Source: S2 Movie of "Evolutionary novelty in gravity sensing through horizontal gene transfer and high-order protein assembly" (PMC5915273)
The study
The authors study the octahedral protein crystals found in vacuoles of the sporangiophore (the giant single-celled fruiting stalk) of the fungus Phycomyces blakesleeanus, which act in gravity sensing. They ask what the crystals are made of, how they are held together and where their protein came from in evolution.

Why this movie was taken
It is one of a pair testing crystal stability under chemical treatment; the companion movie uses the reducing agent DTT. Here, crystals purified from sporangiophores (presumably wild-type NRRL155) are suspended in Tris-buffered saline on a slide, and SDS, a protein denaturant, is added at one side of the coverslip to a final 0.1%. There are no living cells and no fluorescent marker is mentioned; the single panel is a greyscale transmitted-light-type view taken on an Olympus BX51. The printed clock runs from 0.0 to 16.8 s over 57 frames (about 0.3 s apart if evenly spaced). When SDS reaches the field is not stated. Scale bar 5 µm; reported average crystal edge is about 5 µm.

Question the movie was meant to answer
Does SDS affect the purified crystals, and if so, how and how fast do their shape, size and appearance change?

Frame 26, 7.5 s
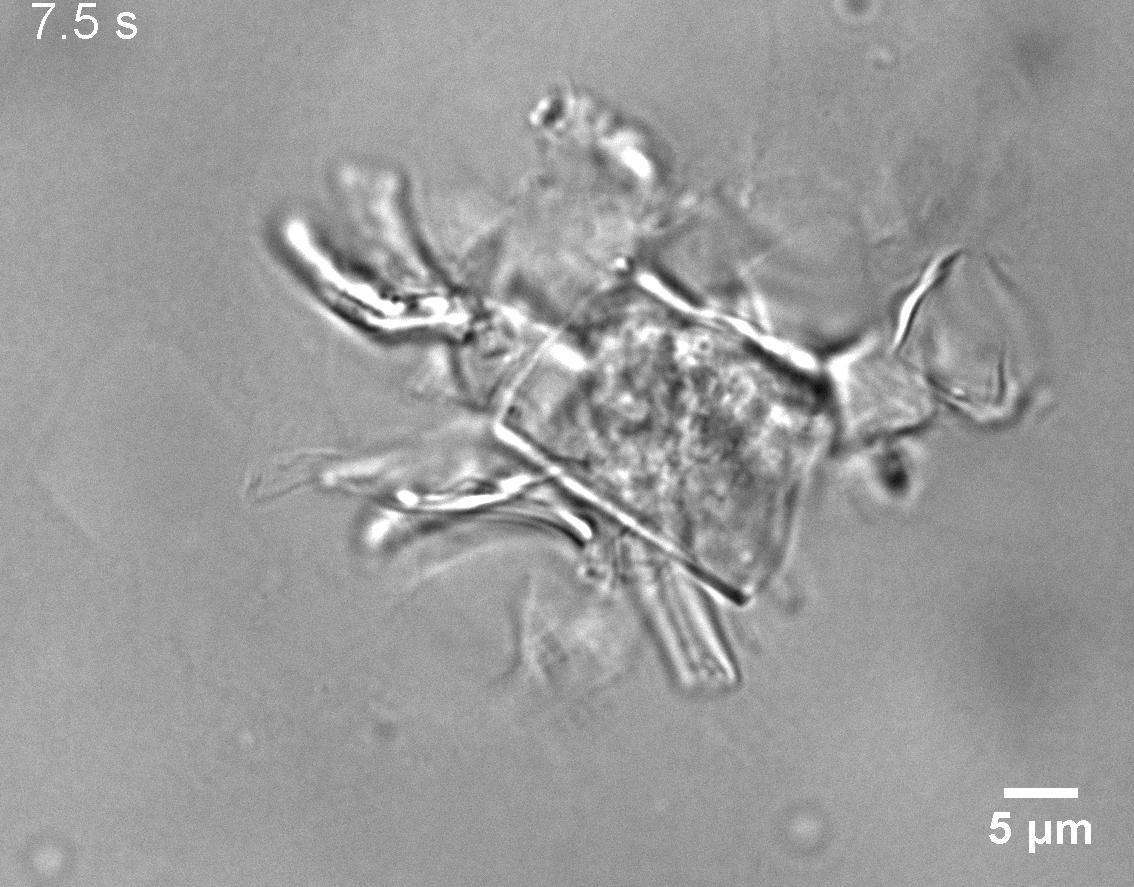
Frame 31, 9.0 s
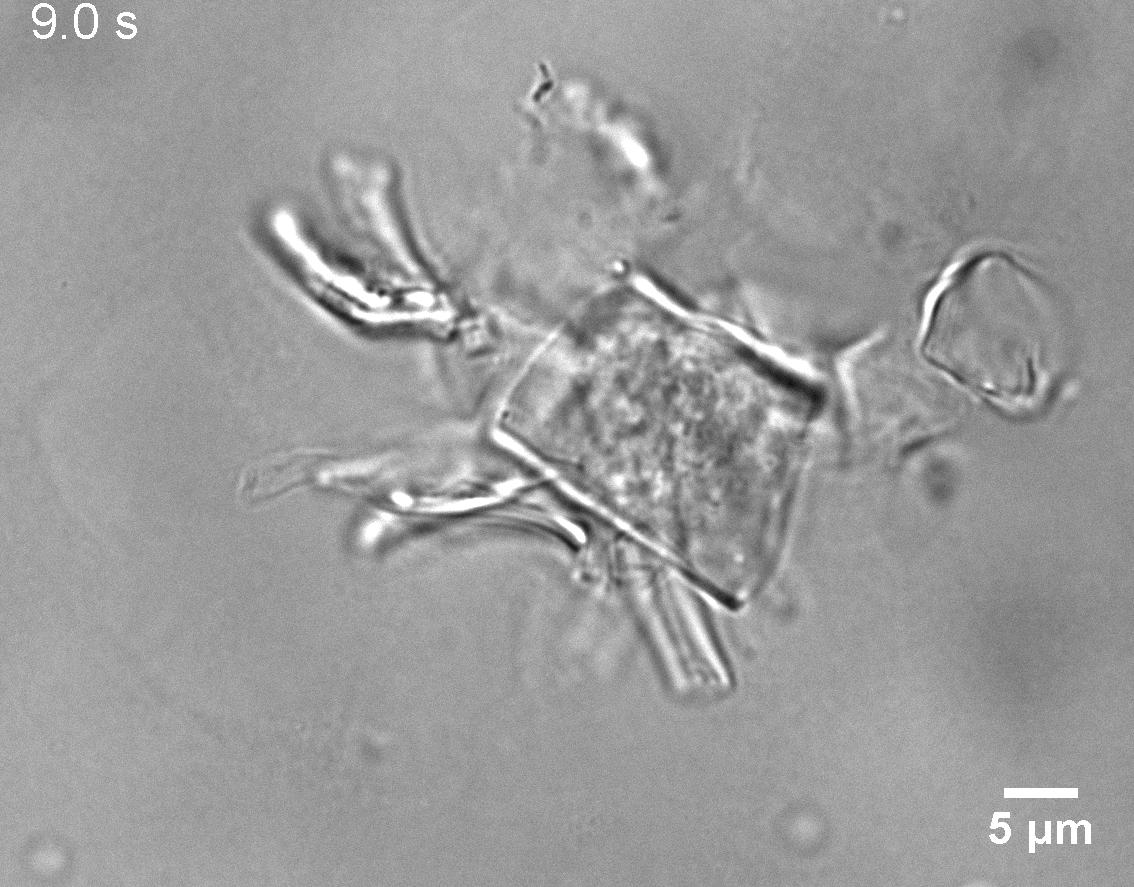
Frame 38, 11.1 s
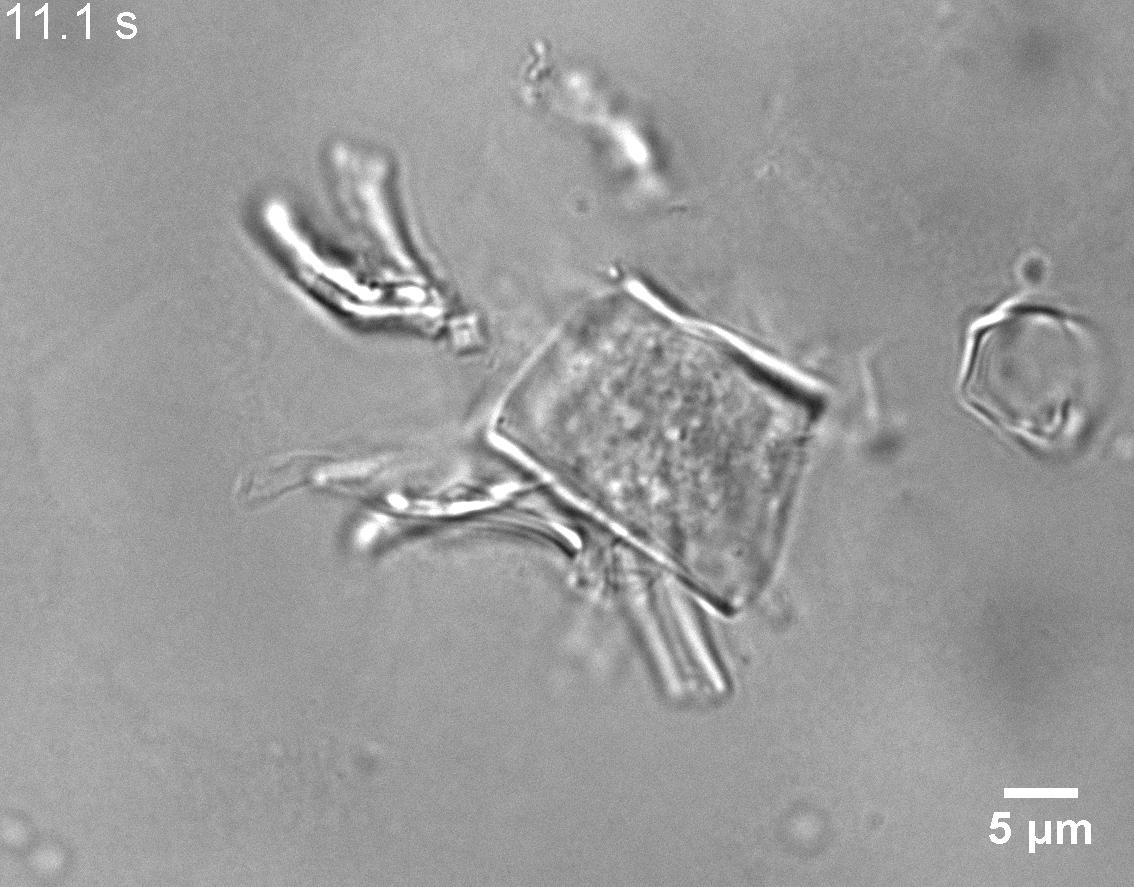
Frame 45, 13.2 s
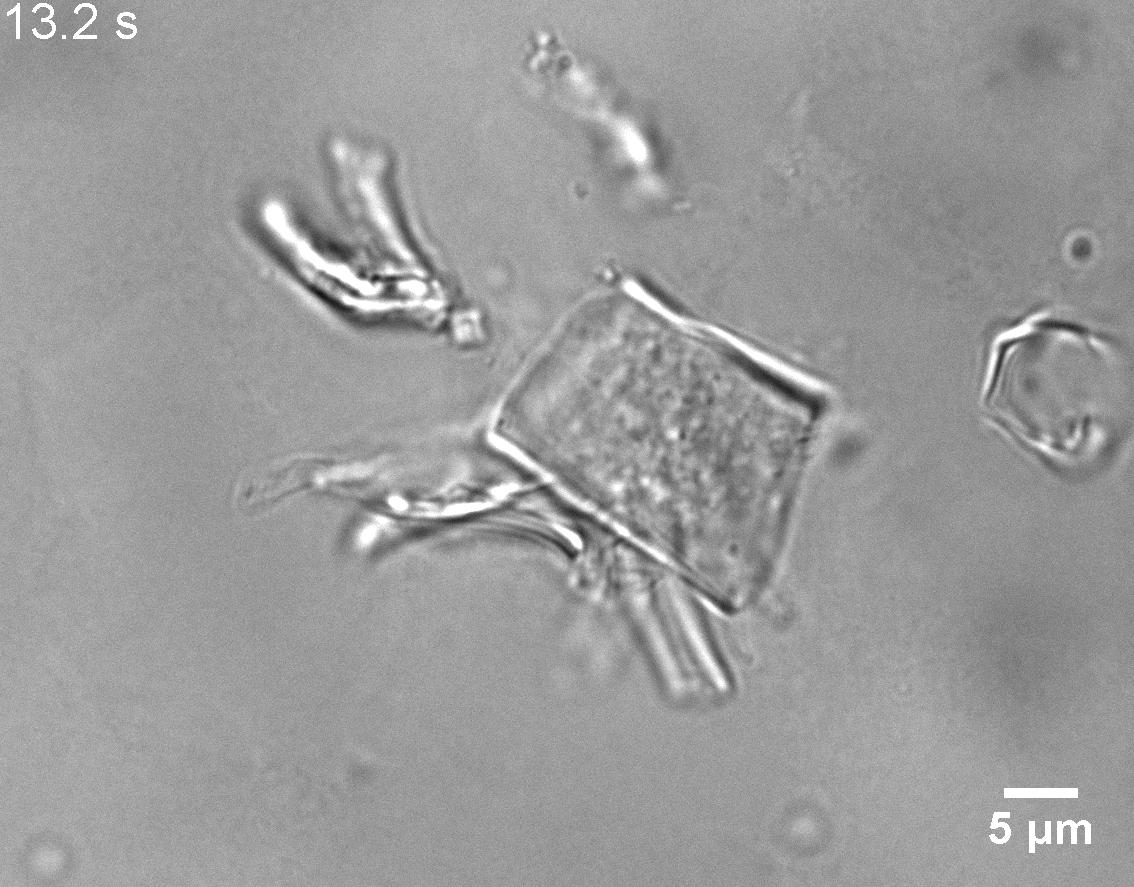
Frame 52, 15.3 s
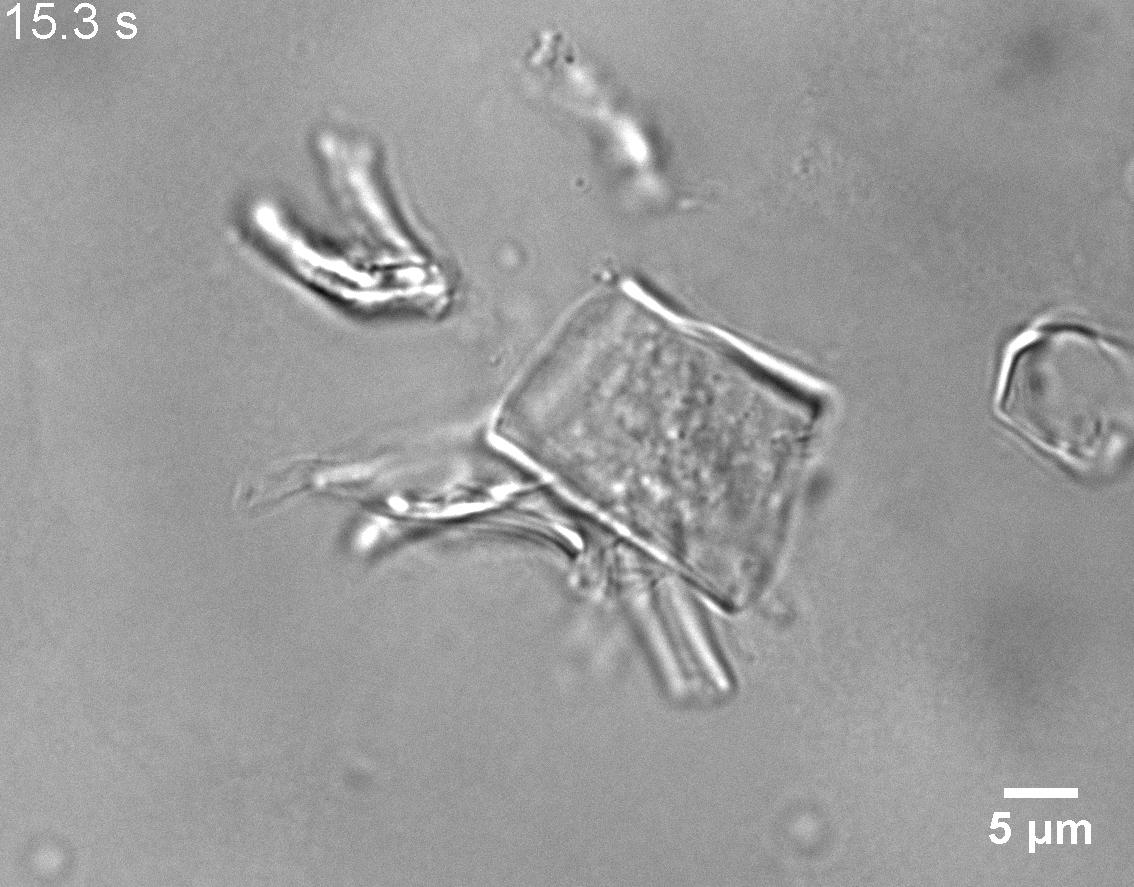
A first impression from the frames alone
The smallest visible crystal is the last to react, then collapses within about 2 s. Seen: a body of about 2 µm keeps right-angled corners until about 13.5 s, long after larger crystals nearby have gone. It then pales, widens to about 3 µm and vanishes by about 15.3 s. Small size should speed detergent entry, so diffusion into the crystal cannot set the delay. Inference: shielding by the sheets, local use-up of SDS by other protein, a threshold of bound SDS, or a crystal that differs in age, packing or composition. SDS binds protein strongly, so depletion inside a protein-rich clump is plausible.

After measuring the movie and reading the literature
A sheltered tiny protein crystal dissolves last
In one movie of a clump of fungal gravity-sensing protein crystals treated with detergent, a single 2-micrometre crystal held at a debris sheet stays sharp until about 13.5 seconds, long after nine larger, more exposed crystals have begun to dissolve, and then fades within about 2 seconds for a reason that the movie cannot show.

The cause of this delay cannot be tested here: there is one late body in one SDS movie, no marker of the detergent front and no isolated small crystal. What can be shown is the timing.

Phycomyces gravity-sensing crystals are lattices of the protein OCTIN, and the movie shows a clump of them falling apart in 0.1% SDS. The square body is real. It is about 2.2-2.6 µm across, recognisable from about frame 22-23, and its rims stay put from 8.7 to 13.5 s. Between frames 47 and 52 the measured rims move out by about 1.35-1.6 times and brightness falls from 32 at frame 46 to 6 grey levels. It moves with the tip of a debris sheet that stays sharp, so it neither drifted away nor simply left focus. By eye, 9 of 9 larger crystals with a clear outline start by about 5.4 s, and 60 of 60 texture blocks finish by 12.0 s.

The reader's 'smallest is last' suggests a puzzle about size. In SDS there is no second sharp crystal this small, so size and place cannot be separated. In DTT, the smallest of 5 tracked crystals reached 10% swelling at 12.2 s, within the 11.7-14.7 s range. That reagent differs, so the evidence is indirect.

Place does matter in this clump. Texture is lost from outside in, with medians from 4.8 to 9.0 s, and the trend holds with the square's area left out (rho 0.56, 54 blocks). The square lay about 7 µm deep when first recognised and stayed against the sheet. Restricted access, with SDS taken up by other protein, is therefore my preferred cause, at about even odds. Three results count against it: the start is later than its depth predicts; the adjacent crystal lobe had gone some 3 s earlier; and an exposed right-hand crystal also began fairly late, at frames 18-19. A tougher crystal or a bound-SDS threshold remains possible. The core also brightened and its lower rim weakened before 13.5 s, so slight earlier change is not excluded.

The source paper states that crystals swell and dissolve in SDS. Its Fig 3 gives DTT stills and bulk SDS centrifugation, and Fig 4 and S11 add no single-crystal timing. Exposure-related spread among dissolving crystals has been studied in salt beds. What is left is one well-documented straggler, of low interest without repeats. Isolated crystals of many sizes, with a dye marking the SDS front, would decide.

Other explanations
1. Intrinsic difference (packing, age, disulphides, composition), about 0.2. For: about 3 s persistence after its neighbour, later than 60 of 60 blocks. Against: ordinary swelling and fading once begun. Untested, one body.
2. Bound-SDS threshold or slow nucleated onset, about 0.2. For: constant rims for at least 4.8 s, then abrupt collapse. Against: onset elsewhere follows place; but it can act together with restricted access.
3. Small size itself delays, about 0.03. In DTT the small satellite reacts at 12.2 s within the 11.7-14.7 s range of 5 crystals. The top-right crystal, latest at 14.7 s, tracked poorly. In SDS no other sharp body of about 2 µm exists, so size cannot be separated from place; the two exposed out-of-focus spots that fade early are not proven small crystals.
4. Non-OCTIN body or optical effect, about 0.07. For: slow brightening and rim loss before 13.5 s. Against: square outline, expansion with contrast loss, sharp adjoining sheet. Its identity as OCTIN is inferred from shape and behaviour.

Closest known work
PMC5915273 (passages and Figs 1, 3, 4, S11 opened) is nearest: same movie, swelling and dissolution in SDS. Left as new: one late body and an outside-in order in this clump.
PMC11228913 (passages opened): individual NaCl crystals in a perfused bed, rates analysed against size and position. Same: spread between individuals by exposure. Differs: salt, no swelling, no SDS.
PMC9213883 (passages opened): disulphide links keep lysozyme crystals from dissolving; no SDS lag seen.
PMC7052140 (passages opened): disulphide and bulk pH solubilisation of Cyt1Aa crystals; no per-crystal timing seen.
PMC7366515 (not opened; listing): stepwise SDS unfolding in solution.
The search was limited to open papers and 8 queries.

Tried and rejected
- Fixed-box contrast decay was spoiled where sheets or swollen edges moved in. In a check the boxes 'left_tip' and 'bottom' missed crystals; 'UL_box' and 'belowsheet' did not give usable decay curves.
- Affine scale fit of the square was run but not printed; rim profiles were used instead. Its printed 'size um' values are pixels.
- Left out-of-focus spots as small-crystal control: trace contaminated by the moving sheet; visual only.
- Detachment as trigger: rejected.
- Pixel p values are not meaningful; replaced by 60 blocks with bootstrap.
- Dark body at the right as a second straggler: never resolved, not counted.

